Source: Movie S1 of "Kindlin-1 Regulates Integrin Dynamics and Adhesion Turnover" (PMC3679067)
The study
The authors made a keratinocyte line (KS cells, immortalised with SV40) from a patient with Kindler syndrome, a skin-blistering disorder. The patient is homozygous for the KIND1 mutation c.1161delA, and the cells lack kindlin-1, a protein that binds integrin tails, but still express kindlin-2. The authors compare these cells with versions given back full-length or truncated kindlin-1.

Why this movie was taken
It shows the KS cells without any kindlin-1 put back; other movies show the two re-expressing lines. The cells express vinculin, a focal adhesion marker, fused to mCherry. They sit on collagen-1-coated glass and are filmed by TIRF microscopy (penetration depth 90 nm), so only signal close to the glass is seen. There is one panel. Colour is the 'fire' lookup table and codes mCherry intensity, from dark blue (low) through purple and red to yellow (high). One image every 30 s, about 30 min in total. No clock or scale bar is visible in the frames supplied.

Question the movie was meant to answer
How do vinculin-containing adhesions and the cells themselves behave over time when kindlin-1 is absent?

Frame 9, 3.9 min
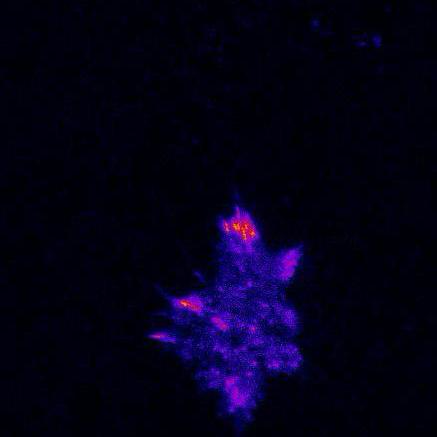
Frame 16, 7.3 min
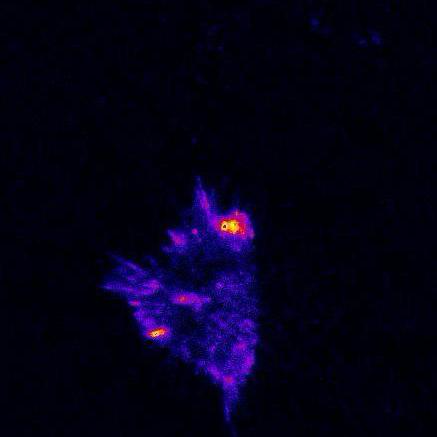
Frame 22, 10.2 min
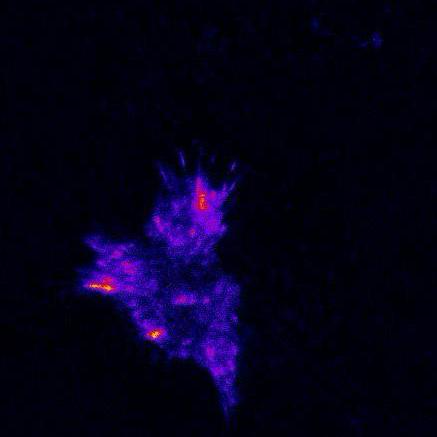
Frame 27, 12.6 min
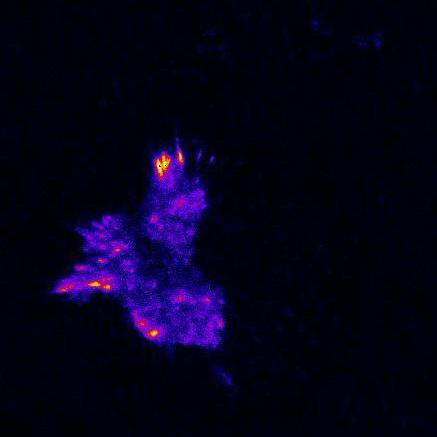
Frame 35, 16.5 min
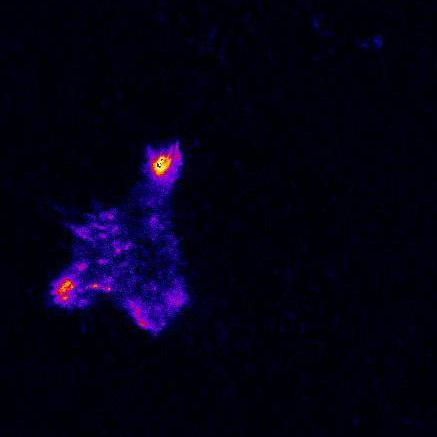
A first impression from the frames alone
A fan of isolated vinculin streaks forms ahead of the edge, and one becomes the cell's main anchor. Seen: from 8.2 min one streak, and by 10.2-11.1 min about five roughly radial, separate streaks, lie beyond the lobe with almost no signal between them and the cell. The one on the leading side enriches from 10.6-11.1 min and is the richest adhesion by 12.6 min; its neighbour also persists, while the outer ones vanish by about 14 min. Known: filopodia can seed adhesions. Inference: kindlin-1-null cells may build their main grips on filopodia instead of behind a lamellipodium, with one or two streaks winning and the rest failing. What selects the winner is unexplained.

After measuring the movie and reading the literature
Tiny forward grips last if cell arrives
A skin cell lacking kindlin-1 set down a fan of tiny grips about 2 µm ahead of itself; the ones its advancing edge reached strengthened and the rest faded, and a cell given kindlin-1 back showed similar events.

What cannot be settled comes first. There is no actin or membrane marker, one cell per genotype, and only correlation; so that the streaks sit on filopodia, and that edge arrival causes their survival, are untested.

The observation is mostly right. Between 8 and 14 min a fan of five vinculin streaks appears ahead of the leading lobe of this kindlin-1-deficient keratinocyte. Three are clearly separate from the cell and a fourth nearly so, with a gap up to about 2 µm, and four of the five sites were blank before. The headline needs correcting: the streak that became the main anchor was never isolated. When first clear it was already joined to the lobe (peak 33, link 18). The oldest isolated streak became the second grip.

The reader called the choice of winner unexplained. In the fan it follows the cell edge: 2 of 5 streaks had the area behind them filled by cell signal and those 2 strengthened; 3 of 5 did not and faded. Among all isolated streaks found automatically, 6 of 7 reached ones grew in this cell and 5 of 5 in the rescued cell, against 1 of 6 and 0 of 7 unreached, with cut-offs chosen afterwards. Correlations are stable over settings and hold with a separate kindlin-1 channel.

One control went partly against this. Fresh spots without a streak also brighten when the cell arrives. Only 5 of 12 reached streaks ended brighter than 95% of matched unseeded spots (3 of 7 here, 2 of 5 in the rescued cell); the fan's S1 beat all 150. One reached streak faded, one unreached brightened, and the order of filling and brightening was mixed. So a seed can become a strong grip, but is not generally decisive.

The link to kindlin-1 loss is not supported. The rescued cell also turns outlying streaks into strong adhesions (2 of 5 above controls), and of four strong anchors examined in the null cell, two arose on or inside an advanced lobe. Frequency cannot be compared.

The paper describes only few, fast-turning adhesions; Fig 5 stills skip the fan, and Figs 1, 3 and 4 show static cells. The rule itself is published: Hu 2014, opened, shows filopodial adhesions maturing when the lamellipodium reaches and pauses at them, and cites Schäfer 2009 for keratinocytes. What remains new is small: one kindlin-1-null cell can do it. Many cells with a membrane marker would be needed to go further.

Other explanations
1. Kindlin-1 loss makes cells build main grips on filopodia instead of behind a lamellipodium: about 5%. Against: in KSK 2 of 5 reached streaks, (149,232) and (134,282), ended at 134 and 137, above 95% of controls (the second with only 12 controls); (134,282) starts on a thin kindlin-1-positive rod. Of 4 strong anchors examined in the KS cell, 1 (156,335) began isolated, 1 (W) as a rooted spike, and 2, (240,225) and (90,284), on or inside an advanced lobe. For: (156,335) rose about 8-fold. Rates are untestable with one cell each.
2. Brightening is just the arriving cell, with no role for the seed: about 35% for the pooled set (7 of 12 streaks no brighter than 95% of controls), about 5% for S1 (above all 150 controls).
3. A thin continuous lamellipodium lies under the streaks, too dim or high for TIRF: about 15%; needs a membrane marker. Against: S1, S3 and S4 link signal 3-9, near background.
4. A strong grip draws the edge to it: about 30% as a contributor; 2 of 11 grown streaks half-rose before filling, 3 tied, 6 after.
5. Retraction remnants: under 5%; 4 of 5 fan sites were blank before.
6. Noise or repeated frames: under 2%; clear streaks persist 5 or more frames, no duplicate frames.

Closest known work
Nearest opened: PMC4167701 (Hu 2014), passages read. Filopodia shaft adhesions in rat fibroblasts (beta3-integrin-EGFP) grow when an advancing lamellipodium overruns and then pauses at them, and are lost when it passes too fast or its cycles are blocked; vinculin staining in human fibroblasts before and after contact. SAME: outlying adhesion, fate tied to edge arrival. DIFFERS: cell type, marker, and here loss goes with the edge not arriving. It states, citing Schäfer 2009 (Exp Cell Res 315:1212), that in keratinocytes nascent filopodial adhesions enlarge when reached by advancing lamellipodia: nearly this event. Schäfer 2009 was not found to open.
PMC2900617 (Schäfer 2010) and PMC2290848 (Nemethova 2008): tried, not in the collection.
PMC3817791 (Rac-null fibroblasts, passages opened): spread by filopodia followed by veils and still form focal adhesions.
PMC5651867 and PMC8456781: abstracts only.
LEFT AS NEW: only that this can be seen in one kindlin-1-null keratinocyte.

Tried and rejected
Nearest-colour decoding of the look-up table gave large errors in bright pixels, so luminance decoding was used. Drift from faint fixed spots was noisy (up to about 3 px), well below the streak spacing. The claim that pooled gain proves a role for the seed was cut back after the matched-control test: 7 of 12 failed it. My earlier KSK examples (84,226) and (240,74) were dropped as support: they ended above only 58% and 75% of controls. KS and KSK rates were not compared: one cell each, different display scaling. The del581 movie was not used as a negative.

